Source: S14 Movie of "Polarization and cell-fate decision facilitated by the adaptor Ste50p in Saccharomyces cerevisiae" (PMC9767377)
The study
The authors use single-cell time-lapse microscopy of the budding yeast Saccharomyces cerevisiae to follow where the adaptor protein Ste50p is, and how much of it there is, while cells are exposed to mating pheromone (α-factor). Cells given pheromone may arrest the cell cycle, keep dividing, or grow a mating projection called a shmoo.

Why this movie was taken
It is one of a set used to compare Ste50p level over time with cell shape in individual cells. The strain lacks its own STE50 and BAR1 (ste50Δ bar1Δ) and carries GFP-tagged STE50 under its natural promoter on a low-copy centromere plasmid. Cells were treated with 2 µM α-factor. Two panels without labels: left, apparently Ste50p-GFP epifluorescence in false colour (grey to red to yellow, seemingly dim to bright; the colour scale is not given); right, DIC of the same field. The paper gives 10 min intervals for its time-lapse imaging and at least 8 h of following; this file has 30 frames with no printed clock, so its exact timing is unsure. No scale bar.

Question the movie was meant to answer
How do Ste50p-GFP level and cell shape behave over time in individual cells exposed to pheromone?

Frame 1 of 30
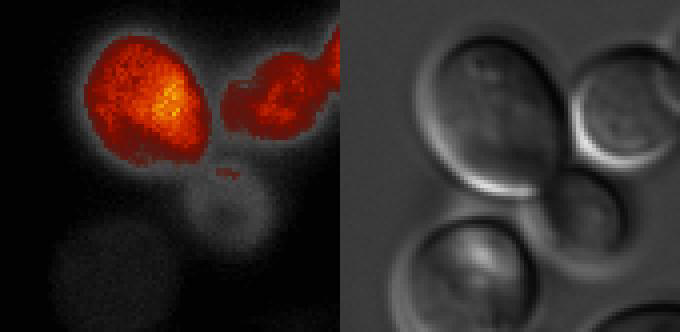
These are budding yeast, presumably MATa cells since they are being tested with α-factor. Pheromone binding to the receptor Ste2p frees Gβγ, which recruits the scaffold Ste5p and, with Cdc42p, activates Ste20p. The signal then passes through Ste11p, Ste7p and the MAP kinase Fus3p, which drives mating genes, G1 arrest and polarised growth into a shmoo. Ste50p binds Ste11p and helps bring it to Cdc42p at the membrane. Without Bar1p the cells cannot degrade α-factor, so the stimulus should persist; the experiment asks whether Ste50p level tracks what each cell becomes.

The cells already differ greatly in Ste50p. The large ovoid cell has the most, spread through its cytoplasm and strongest off-centre, while its upper neighbour has an intermediate level. The small cell touching the ovoid one is dim, and the round cell below is near background. Uneven inheritance or loss of the plasmid probably explains much of this, and a cell without it would have no Ste50p source at all. The small cell could be a daughter, but the sharp drop in signal argues against open cytoplasm between them. No cell has a clear shmoo: the intermediate cell's blunt GFP extension reaches only to its own flat side in DIC, so it is part of the cell body. Ste50p forms no distinct cortical patch.

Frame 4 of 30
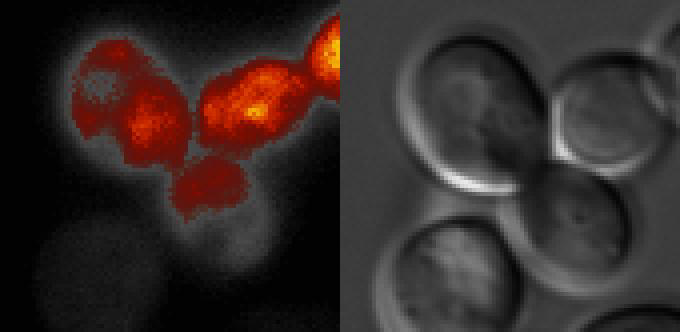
Ste50p levels are diverging between cells. The ovoid cell loses signal in each frame while its upper neighbour gains it overall, so bleaching or a change in illumination across the whole field cannot explain both. The ovoid cell's DIC rim stays equally sharp, so its loss is probably real: Ste50p turnover outpacing synthesis could cause it. The upper neighbour's gain suggests net synthesis, but its biggest step comes at the end, just as its DIC rim narrows, so refocusing may exaggerate that step. The round Ste50p-poor area opening in the ovoid cell roughly matches a circular outline in DIC, probably a vacuole that excludes the cytosolic protein.

The small cell clearly enlarges and gains Ste50p, mainly in the half facing the ovoid cell, with its largest step at that same refocused moment. Growth without a visible bud of its own fits a daughter or unarrested bud enlarging, but also growth during G1 arrest. A vacuole may keep its far half dim; the broad signal is not a cortical patch.

The upper neighbour's blunt flank fills with signal, as part of its cytoplasm would. No shmoo is evident, and the round cell stays near background.

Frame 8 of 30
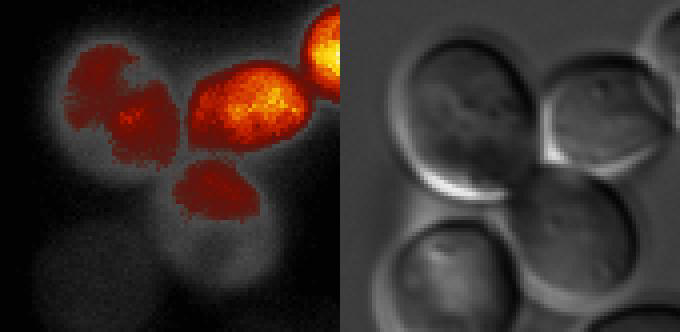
Ste50p levels continue to diverge. The ovoid cell keeps losing Ste50p, its strong central signal falling to a low, patchy one, although it barely grows and shows no bud. Dilution therefore explains little of the loss; degradation outpacing synthesis probably does, perhaps with some bleaching. The Ste50p-poor area in this cell widens, shrinks and then reappears as a notch on another side, as a vacuole reshaping or moving through focus would.

The upper neighbour gains Ste50p, which fills its cytoplasm more evenly, so synthesis probably exceeds loss there. It is not forming an obvious projection: its flat side lies against the ovoid cell.

The small cell has grown to nearly its neighbours' size, about twice its starting area, without a visible bud, which still fits either a growing daughter or G1 arrest. Its Ste50p changes little in intensity as it expands, suggesting that synthesis roughly offsets dilution, and remains greatest in the half facing the ovoid cell.

The Ste50p-poor round cell makes no shmoo either. That alone says little, because in other work the Ste50p-Ste11p interaction is important for efficient mating signalling (PMC2291563), so a cell short of Ste50p might respond weakly. The upper neighbour says more: rising Ste50p has not yet brought a projection.

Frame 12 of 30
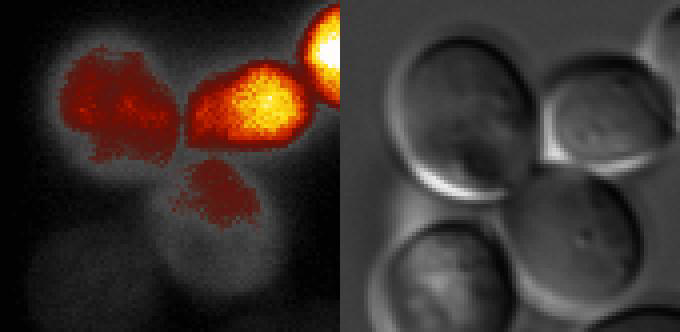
The two Ste50p-rich cells are still accumulating Ste50p while the others hold steady or decline, so synthesis probably exceeds loss only in some cells. The upper neighbour brightens mostly early on, then stays high, and the cell beyond it at the field edge also gains. Plasmid copy number or promoter activity could differ between cells, but neither is measured here.

In the upper neighbour, Ste50p is no longer evenly spread: it is highest in the half away from the ovoid cell. This broad maximum shifts from frame to frame and lies inside the cell, so it looks more like cytoplasm redistributed around organelles, or a thicker part of the cell, than a cortical polarity patch. The cell's tapered side is the dimmer one and does not visibly extend in DIC.

The ovoid cell's Ste50p has nearly levelled off, suggesting that synthesis now roughly balances loss. The small cell dims slightly while growing little, so dilution alone explains this poorly. No bud or clear shmoo appears.

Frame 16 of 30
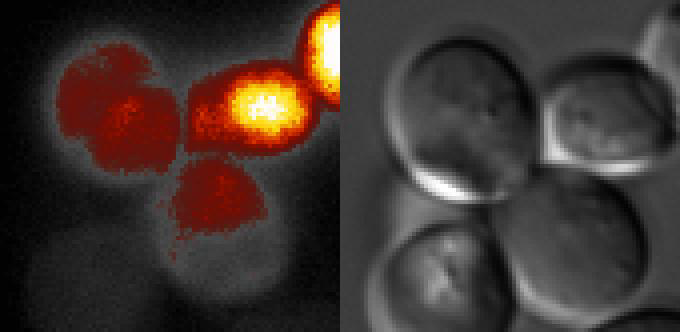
The cells stay on separate Ste50p courses, and three changes are modest. The upper neighbour concentrates Ste50p further: its broad maximum tightens and brightens by the end in the half away from the ovoid cell, while its tapered side stays dimmer. Net synthesis probably continues, but the body could be thick cytoplasm or a nuclear region; no marker separates these. A polarity patch should lie at the cortex, and this does not.

The small cell regains a little Ste50p while still expanding slightly, so synthesis now probably just exceeds dilution and loss, reversing its earlier dimming. A sharp edge divides its richer half from a dim, smooth half, supporting a large vacuole that excludes cytosolic protein.

The ovoid cell holds its low level, its Ste50p-poor notches shifting as vacuoles would. The round cell remains near background, yet its internal granules keep rearranging, so it looks alive. None buds or makes a clear shmoo, so these differing levels still produce no visible difference in shape.

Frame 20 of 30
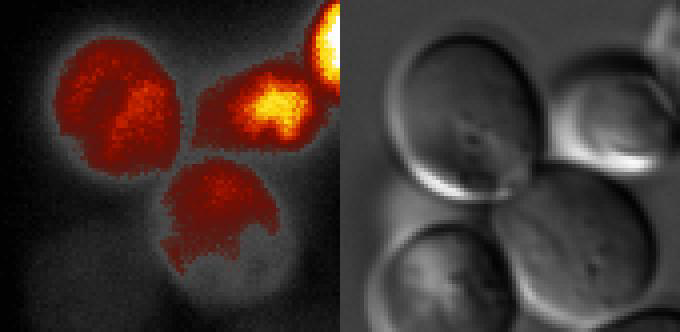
Ste50p trends now reverse in two cells. The upper neighbour, which had been accumulating Ste50p, loses it: its maximum dims and shrinks, and its tapered side fades too, so protein is not simply moving between the two halves. Loss may now exceed synthesis, but the sharpest fall in its total signal comes as its DIC rim abruptly broadens, so a drift out of focus could account for much of the drop.

The ovoid cell instead regains Ste50p after its long decline. Its notch fills and a brighter band develops across the cytoplasm, even as the cell enlarges slightly, which suggests renewed net synthesis along with vacuole rearrangement. These opposite changes argue against uniform bleaching or lamp changes, although focus may be changing differently across the field.

The small cell keeps expanding and gains Ste50p in both halves, so synthesis probably more than offsets dilution. The edge of its Ste50p-poor half becomes scalloped, as a lobed or dividing vacuole would make it. The round cell stays near background. Still no bud or clear shmoo appears: the cells can grow and change Ste50p level without visibly polarising.

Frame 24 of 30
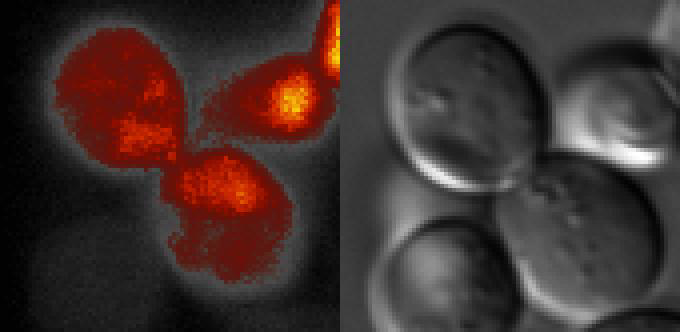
The small cell now gains Ste50p fastest, so net synthesis is probably outpacing dilution and loss. Its half facing the ovoid cell brightens to the end of the interval, while signal reaches into its formerly poor half, first as patches and strands and then more broadly. Because both halves gain, redistribution alone is unlikely; cytoplasm between shrinking or dividing vacuole lobes would explain the pattern.

The ovoid cell's recovery stalls: its central Ste50p band persists, then dims and breaks up, leaving the richest region near the small cell. The small cell's granules also gather near this contact at the end, but a broad rich region and clustered granules also arise as cytoplasm shifts around vacuoles. Neither cell shows a cortical patch or projection, so this does not show polarisation. The two signals meet only at the end, which blur between touching cells could produce, so this is not evidence of fusion.

The upper neighbour keeps losing Ste50p, though it remains blurred in DIC. The cell at the field edge also dims, partly because less of it is in view. The round cell stays near background.

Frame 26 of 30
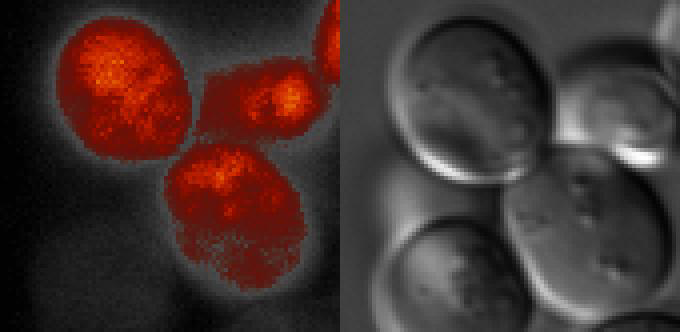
The ovoid cell regains Ste50p and reorganises its cytoplasm. Signal rises first along the side away from the small cell, then builds into a broad maximum in that far half, with strands reaching across the cell. Its overall signal increases, so redistribution alone is unlikely; renewed net synthesis probably contributes, perhaps with a small focus change, since GFP outlines sharpen.

Ste50p enrichment beside the small cell fades and the small cell's granules disperse from the contact, so the enrichment there was brief and behaved like moving cytoplasm rather than a lasting polarity site. A dim gap now separates the two signals, further arguing against fusion.

The small cell stops gaining: Ste50p spreads briefly, then its far half becomes mottled and dim again, as shifting vacuole lobes would make it. The upper neighbour's maximum dims and splits while its tapered side fills in and its total barely changes, so redistribution or focus could explain its change. The round cell stays near background, and no cell visibly buds or forms a clear shmoo.

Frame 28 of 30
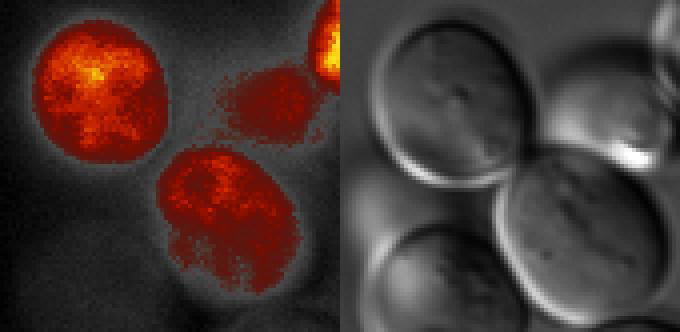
The ovoid cell's Ste50p rise is nearly levelling off. Its mean signal increases only slightly, while haze from out-of-focus fluorescence brightens the surrounding field by a similar amount, so continued net synthesis is not shown. The visible change is in distribution: its maximum intensifies toward the cell centre around dim pockets, probably vacuoles, and stays inside the cell rather than at the cortex.

The upper neighbour's signal falls faster than before: its tapered side fades first, then its maximum drops to a low, diffuse remnant. Both parts dim, so redistribution within the cell cannot explain this. Degradation may contribute, but its DIC interior blurs further just as the small cell's rim sharpens, so the focal plane has moved and probably accounts for much of the drop. The cell at the field edge brightens sharply at the end, as more of it comes into view.

The small cell holds its overall Ste50p while its brightest part dims. A round Ste50p-poor pocket opens in its richer half and a notch deepens in the other, consistent with vacuoles remodelling. Its granules line up along the long axis, but it does not extend a projection. The round cell stays near background, and still no bud or clear shmoo appears.

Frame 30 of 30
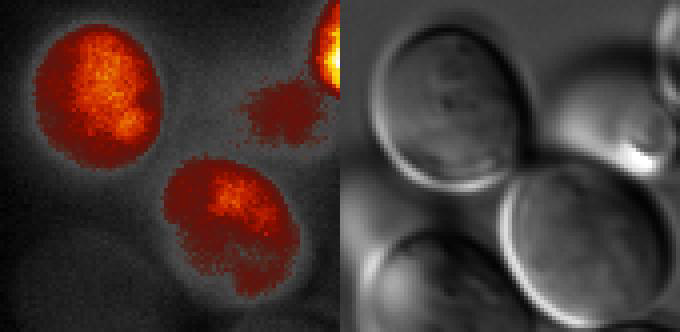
The ovoid cell holds its recovered Ste50p level as its cytoplasm reorganises. The branched maximum first gathers in the half away from the small cell, then consolidates into a band along the long axis, with a lobe toward the small cell's side. The brightest spot softens while the band fills in and the flanks dim, so redistribution around moving vacuoles explains this better than new synthesis. Dimmer cytoplasm still separates the lobe from the cell edge, so it is not a clear cortical polarity patch.

The small cell's round Ste50p-poor pocket closes and a compact maximum forms nearby, while its opposite notch deepens and then partly fills, as vacuole remodelling would produce. The upper neighbour fades further but remains blurred, so its true loss is uncertain.

No cell has visibly budded or made a clear shmoo. That fits arrest without projection, though arrest was not measured. Rising, falling and near-background Ste50p all went with the same outcome, and without a shmooing cell in this field the movie cannot test level as a predictor of shape.

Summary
In yeast, pheromone acts through Ste2p and Gβγ to drive a MAP kinase cascade, and Ste50p helps bring Ste11p to Cdc42p at the membrane. Here, neighbouring cells under the same stimulus followed different Ste50p courses. At 10 min per frame, which is unconfirmed, the movie spans about 4.8 h.

The ovoid cell started with the most Ste50p of the fully visible cells and fell to its lowest level by frames 7–8 (about 60–70 min). It stayed low until about frame 16, then recovered to about its starting display level by frame 28 (270 min), growing under 20% in area. Its upper neighbour brightened by frame 8, with a step at frame 4 that refocusing may exaggerate, and peaked near frame 16. It then declined to a faint remnant by frame 30 (290 min), but its DIC rim blurs abruptly at frame 18 and again near frame 28, so focus probably exaggerates this loss. The small cell doubled in area by frame 8, reached roughly 2.5 times its starting area, and gained Ste50p on balance. The round cell stayed near background, probably because it lacked the plasmid. Shifting vacuoles plausibly shaped the distribution. No cell visibly budded or made a clear shmoo.

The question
The movie answers this partly. It shows that Ste50p level varies strongly between cells and can reverse within one: frames 1, 8, 20 and 30 show the ovoid cell falling and then recovering. Cells with rising, falling and low Ste50p all stayed without a projection. The near-background cell is weak evidence against a link, since a cell lacking Ste50p may signal poorly; the brighter cells that failed to shmoo matter more. Growth without budding fits G1 arrest, but no cell-cycle marker confirms it.

Companion movies supply the missing contrast. In S10 and S11, listed as shmoo-forming cells, Ste50p-GFP rises until it saturates the display as a projection emerges, visible by about frames 12–17. In S15, listed as no-shmoo cells, two cells rise to about frames 20–22 and then fall. The cells here resemble S15, so a transient rise is not enough for a shmoo; a larger, sustained rise may accompany one. Display scales are not given, so levels cannot be compared directly between movies, and a handful of cells cannot show that level decides fate.

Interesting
1. Ste50p rises and falls out of step between touching cells. Changing synthesis or degradation could cause this. I am fairly sure of the ovoid cell's fall, since its DIC rim stayed sharp, and of most of its recovery, though haze blurs the last frames; I am less sure of the neighbour's late loss. Z-stacks with a constitutive red protein from the same plasmid would separate focus and copy number, and a cycloheximide chase would measure turnover.

2. The small cell kept or raised its Ste50p signal while enlarging about 2.5-fold in area (frames 1, 8 and 26). Synthesis may outpace growth. The trend is clear, but true concentration is uncertain, because a thicker cell also looks brighter. Volume-corrected imaging of chromosomally tagged Ste50p, with Whi5p to report cell-cycle state, would test it.

3. Ste50p gathers in a broad internal maximum (the upper neighbour at frame 20, the ovoid and small cells at frame 30), with no clear cortical patch. In S10, by contrast, signal extends into the emerging projection. The maximum may be thick cytoplasm between vacuoles, or enrichment around or in the nucleus. I favour cytoplasm with moderate confidence. Vacuole and nuclear markers, with free GFP as control, would distinguish these, and Bem1p would reveal any missed polarity site.

